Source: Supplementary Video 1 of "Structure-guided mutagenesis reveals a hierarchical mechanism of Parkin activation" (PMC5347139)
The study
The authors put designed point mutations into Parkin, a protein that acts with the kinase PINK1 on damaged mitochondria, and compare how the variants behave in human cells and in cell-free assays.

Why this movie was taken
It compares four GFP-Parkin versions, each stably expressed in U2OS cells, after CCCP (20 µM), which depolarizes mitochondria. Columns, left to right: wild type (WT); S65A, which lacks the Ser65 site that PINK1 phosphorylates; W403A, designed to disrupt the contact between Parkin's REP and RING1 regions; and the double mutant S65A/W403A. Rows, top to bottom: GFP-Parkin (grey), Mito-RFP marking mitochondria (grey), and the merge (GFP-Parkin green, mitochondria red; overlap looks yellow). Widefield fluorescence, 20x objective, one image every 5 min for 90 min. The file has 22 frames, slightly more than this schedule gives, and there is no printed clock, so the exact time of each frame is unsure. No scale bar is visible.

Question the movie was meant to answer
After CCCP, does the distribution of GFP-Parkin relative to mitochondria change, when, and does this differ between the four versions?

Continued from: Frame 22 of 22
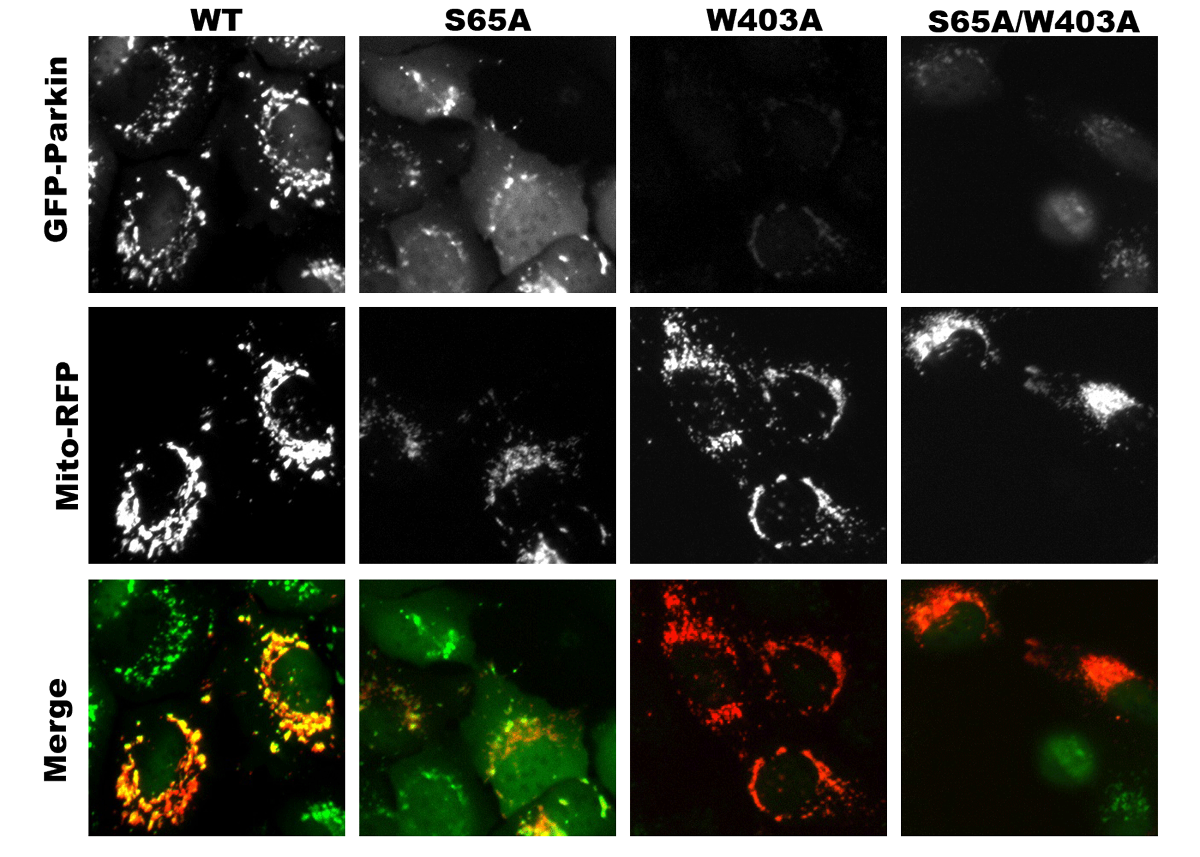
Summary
Parkin is a soluble, self-inhibited ligase that damaged mitochondria capture. From other work, depolarization stabilizes PINK1, which makes phospho-ubiquitin that binds Parkin, then phosphorylates Parkin at Ser65; active Parkin builds more ubiquitin for PINK1. The movie shows Parkin relocation and mitochondrial shape, not these intermediates.

At frame 1 all four versions were diffuse, apart from one speck in a W403A cell. Times assume 5-min frames counted from frame 1. W403A formed specks by about 5–10 min and outlined fragmented mitochondria by 25–30 min. The double mutant followed at 20–25 min, in all its cells nearly together. WT began in scattered cells at 15–20 min, reached most cells by 40–45 min, then strengthened until about 80–90 min, as expected of feed-forward recruitment. S65A showed specks in one cell by about 25 min, in several by 55–60 min, and stayed incomplete at the end. Deposits reached half their maximal area at about 25 (W403A), 40 (double mutant), 50 (WT) and 65 min (S65A).

Total GFP then fell to about 26% of the start in W403A, 37% in the double mutant and 77% in WT, but not in S65A. Mitochondria shortened, and in WT drew closer to the nucleus, but Mito-RFP persisted, so no mitochondrial clearance was visible.

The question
Yes: GFP-Parkin moves from a diffuse pool to mitochondria, and timing differs between versions. Frame 1 shows the common start; frames 2–4 show W403A moving first; frames 5–7 the double mutant; frames 4–13 the staggered WT response; frames 6–22 the slow S65A response. Thus W403A speeds recruitment and partly compensates for lost Ser65, in line with its rescue of S65A Parkin in mitophagy assays (PMC10027901).

The movie answers clearly for redistribution and the order of build-up, but only partly for exact timing and extent. Each line has one field with few cells, first onset overlaps between WT, S65A and the double mutant, the CCCP addition time is unsure, and expression differs. Without an untreated control, CCCP dependence rests on the design.

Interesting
1. WT mitochondria shortened by frames 4–7, before visible Parkin arrived in those cells. Fragmentation may begin independently of Parkin, probably through OMA1–OPA1. Confidence: high for the order, moderate for the cause. Test: repeat in Parkin-null and OMA1-knockout cells.

2. Within one WT cell, some mitochondria were heavily coated while neighbours showed little Parkin, from frame 16 to the end. Local feed-forward, or unequal PINK1, could explain this. Confidence: moderate; the contrast is present in GFP alone, but widefield blur remains. Test: confocal imaging with phospho-ubiquitin and PINK1 reporters.

3. GFP-Parkin loss followed recruitment: W403A was steady through frame 6, then fell; the double mutant fell later, WT later still, and S65A hardly at all. Steady bleaching would start at frame 1, so degradation of recruited Parkin is likelier. In other cells CCCP-induced loss needs phospho-ubiquitin binding, and autoubiquitination was not required (PMC6690910). Confidence: moderate, because illumination per line is not stated. Test: unilluminated immunoblots with and without proteasome inhibitor, and a catalytically dead C431S/W403A version.

